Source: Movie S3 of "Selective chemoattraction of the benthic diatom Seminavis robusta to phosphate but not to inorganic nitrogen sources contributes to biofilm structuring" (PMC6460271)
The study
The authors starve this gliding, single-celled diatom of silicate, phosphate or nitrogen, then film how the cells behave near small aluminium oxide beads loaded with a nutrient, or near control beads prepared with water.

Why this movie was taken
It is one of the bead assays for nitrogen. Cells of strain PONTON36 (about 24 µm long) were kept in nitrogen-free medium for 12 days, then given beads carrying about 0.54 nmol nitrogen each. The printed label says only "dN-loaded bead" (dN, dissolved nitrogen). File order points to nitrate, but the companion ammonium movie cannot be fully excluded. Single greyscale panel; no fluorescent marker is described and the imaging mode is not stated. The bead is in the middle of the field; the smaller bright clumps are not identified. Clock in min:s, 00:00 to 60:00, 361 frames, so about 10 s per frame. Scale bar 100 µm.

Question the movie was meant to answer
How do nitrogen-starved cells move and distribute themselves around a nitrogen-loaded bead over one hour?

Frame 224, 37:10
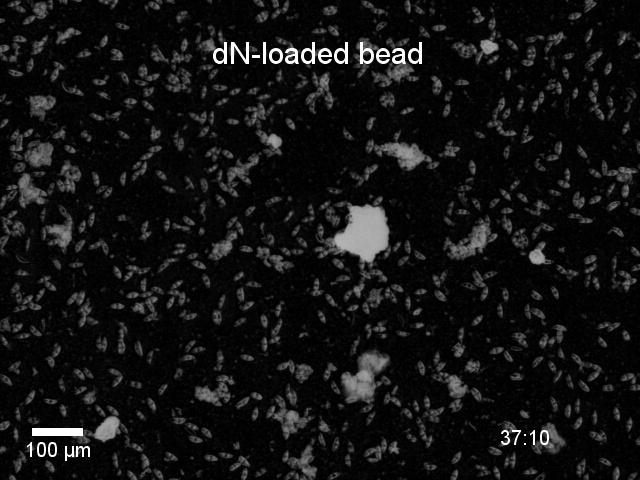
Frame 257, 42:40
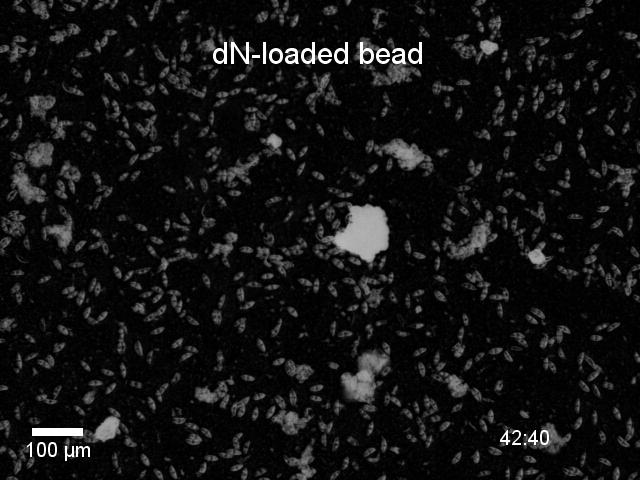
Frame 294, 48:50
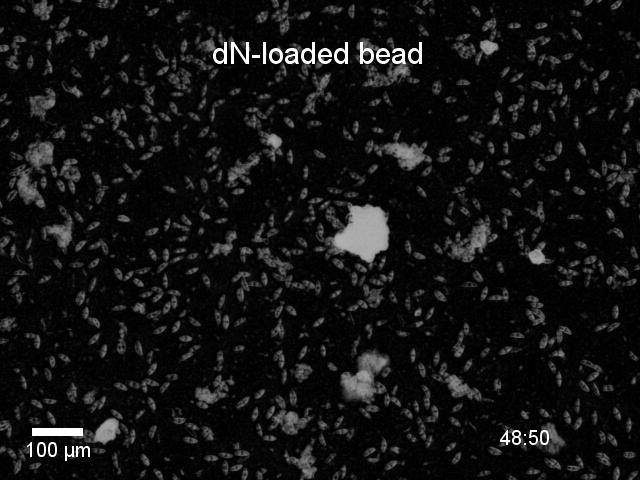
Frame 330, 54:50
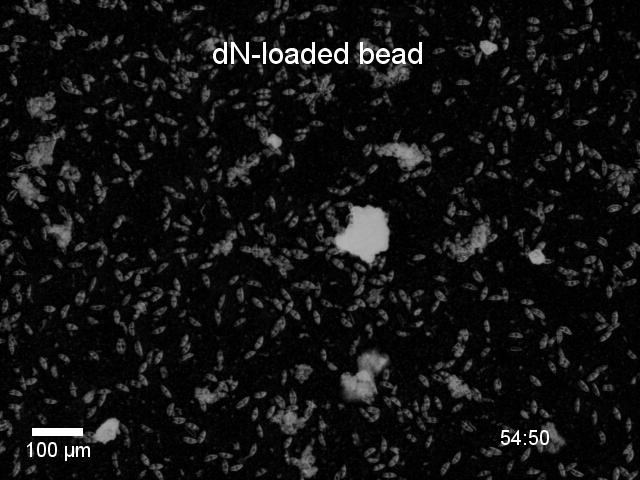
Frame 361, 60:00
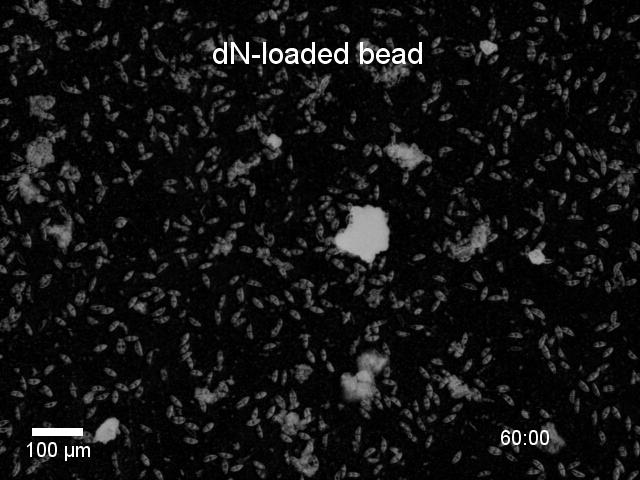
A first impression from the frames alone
A broad cell fixed for over 40 min appears to resolve into two slim parallel cells, leaving one: possible late separation of sister cells. From 00:00 to about 44:30 this spot holds one unusually wide, roughly four-lobed body with constant orientation, while gliders pass. Near 48:00–48:50 two narrow, nearly parallel cells lie there, and from about 51:20 mostly one normal-width cell remains. Notes 4 and 12 called it resting, dead or empty, and the later notes do not follow it up. Dividing diatoms lie as paired daughters in a shared girdle before separating, so this could be sister separation in a culture starved of nitrogen for 12 days. That would mean some cells were arrested late in division, or finish it when nitrogen returns. This is inference from widely spaced frames. Two unrelated cells lying together, or a visitor stopping alongside, would look similar.

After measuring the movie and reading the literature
Nitrogen-starved diatom widens, then releases a probable twin
In a diatom culture kept without nitrogen for 12 days, a resting cell widens into a double body and then lets go of one half, which glides away; nine bodies in this one-hour film split like this, but only two of the nine were also seen to widen first.

First, what could not be tested: these files hold no DNA or wall stain and no nitrogen-starved movie with a control bead, and sorting was by eye, not blinded. Division is inferred from shape and movement; its cause is untested.

A diatom divides inside its mother's glass box, so just before release two daughters lie side by side as one broad body. The first reader suspected such a release southwest of the bead. A release is there, but not in the frames described.

The body at about (217,317) keeps its place for 47 minutes. Its early breadth is partly a second cell overlapping it, which moves off by about frame 30. At frames 58-103 it is 6.8-7.4 px wide; by 118-122 it looks four-lobed and by 158-178 it is 8.3-8.4 px wide. Gliders cross it at 103-119, so the change is partly hidden. At 46:50-47:00 the left half slides off the upper end and glides away. Area falls from 103 to 59 px and brightness to 0.53. The pair at 48:00-48:50 is the remaining cell and an unrelated glider.

Nine bodies in this movie drop from broad to slim like this, seven of 14 detector hits plus two found by eye; the brightness ratio is 0.44-0.61 in the seven measured cleanly. Only two of nine were followed from narrow, through widening, to splitting. The ammonium movie gives three of six hits, two with a clean halving. The two phosphate-starved movies give none of 20, but they look blurrier and hold fewer resting broad bodies, and the detector missed real events here. That contrast is weak.

Ordinary vegetative division explains this best. The main rival is a docked visitor. One pair in the ammonium movie looked broad and lobed while a visitor stayed, so the look alone is not proof. Against docking here, area rose from about 79 to 103 px, less than a whole cell alongside would add; partial overlap keeps the rival alive.

Arrest late in division is not supported: bodies change within the hour. A bead effect is not shown: two doublets are present in the first frames and events do not evidently cluster near the bead. Time of day and transfer 24 h earlier remain open.

The paper reports bulk growth, starvation until no further growth, and no response in this movie. PMC4726125 describes Seminavis division; PMC2872877 says nitrogen starvation generally arrests diatoms in G1. What is left as new is the filmed release under this starvation.

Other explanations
1. Two unrelated cells docked side by side, then parting: about 0.1 for this body, higher for the 7 bodies not followed from narrow. For: the docked pair (162,350), and gliders on this body at 103-119. Against: area rises from about 79 to about 103 px, whereas a whole added cell of about 59 px lying alongside would give about 138 px (arithmetic mine); part-overlap could reduce that figure, so this weakens but does not exclude docking.
2. One cell rolling to another view: about 0.02. Against: a separate cell comes off.
3. A visitor leaving. True of the 289-297 pair, false of 282-283.
4. Arrest late in division, released by nitrogen: not supported, about 0.1. This body, (143,72) and (121,345) change within the hour; (282,41) and (334,191) are already broad and lobed at frames 10 and 5, too early for the bead to be the likely start. Measured distances of ten events (nine plus the doubtful one) have a median of 389 µm from the bead against 435 µm for the field, not tested statistically.
5. Ordinary light-phase division, or recovery after scraping and transfer 24 h before filming: not excluded; a possible reason for the timing.

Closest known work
Nearest: PMC4726125 (opened, passages): Seminavis division, daughters forming valves inside the mother wall, counts of dividing cells. Same process; passages read contain no nitrogen starvation and no filmed separation.
PMC2872877 (opened, passages): nitrogen starvation in diatoms generally gives G1 arrest; Phaeodactylum restarts division after nitrate return. Differs: another species, bulk measures.
PMC6460271 (source, opened): bulk growth without nitrogen at a lower rate in week 1.
PMC2577256 (Gillard 2008, Seminavis cell cycle): tried, not in the open collection, unchecked.
Left as new: filmed release of probable sisters in a Seminavis culture starved of nitrogen for 12 days. Searches 26, 27, 33, 36 did not show it; titles and abstracts only.

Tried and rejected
Spots (290,365) and (240,296) were not the described cell. The 48:00 pair as sisters: rejected. A strict area-halving detector gave 5, 0, 2 and 3 hits (main, s002, s003, s005); in main it found the target and (282,41) but missed clear events. A looser one gave 14, 7, 6 and 13 and still missed (334,191) and (143,72), so its sensitivity is incomplete and zero in the P movies is not proof of absence. The P movies look blurrier and hold fewer static broad bodies (11 and 10, against 25 and 18). Rejected in main: (145,105), (85,136), (158,473), (145,459), (380,445), (590,3); doubtful: (535,313). Rejected in s003: (35,346), (136,218), (164,348). Not used from a check: after-value at (143,72); before-values at (334,191), (535,313), and (632,265) in s003, affected by neighbours, weak signal or the frame edge. So clean halving in s003 is 2 of 3. No evident clustering near the bead.

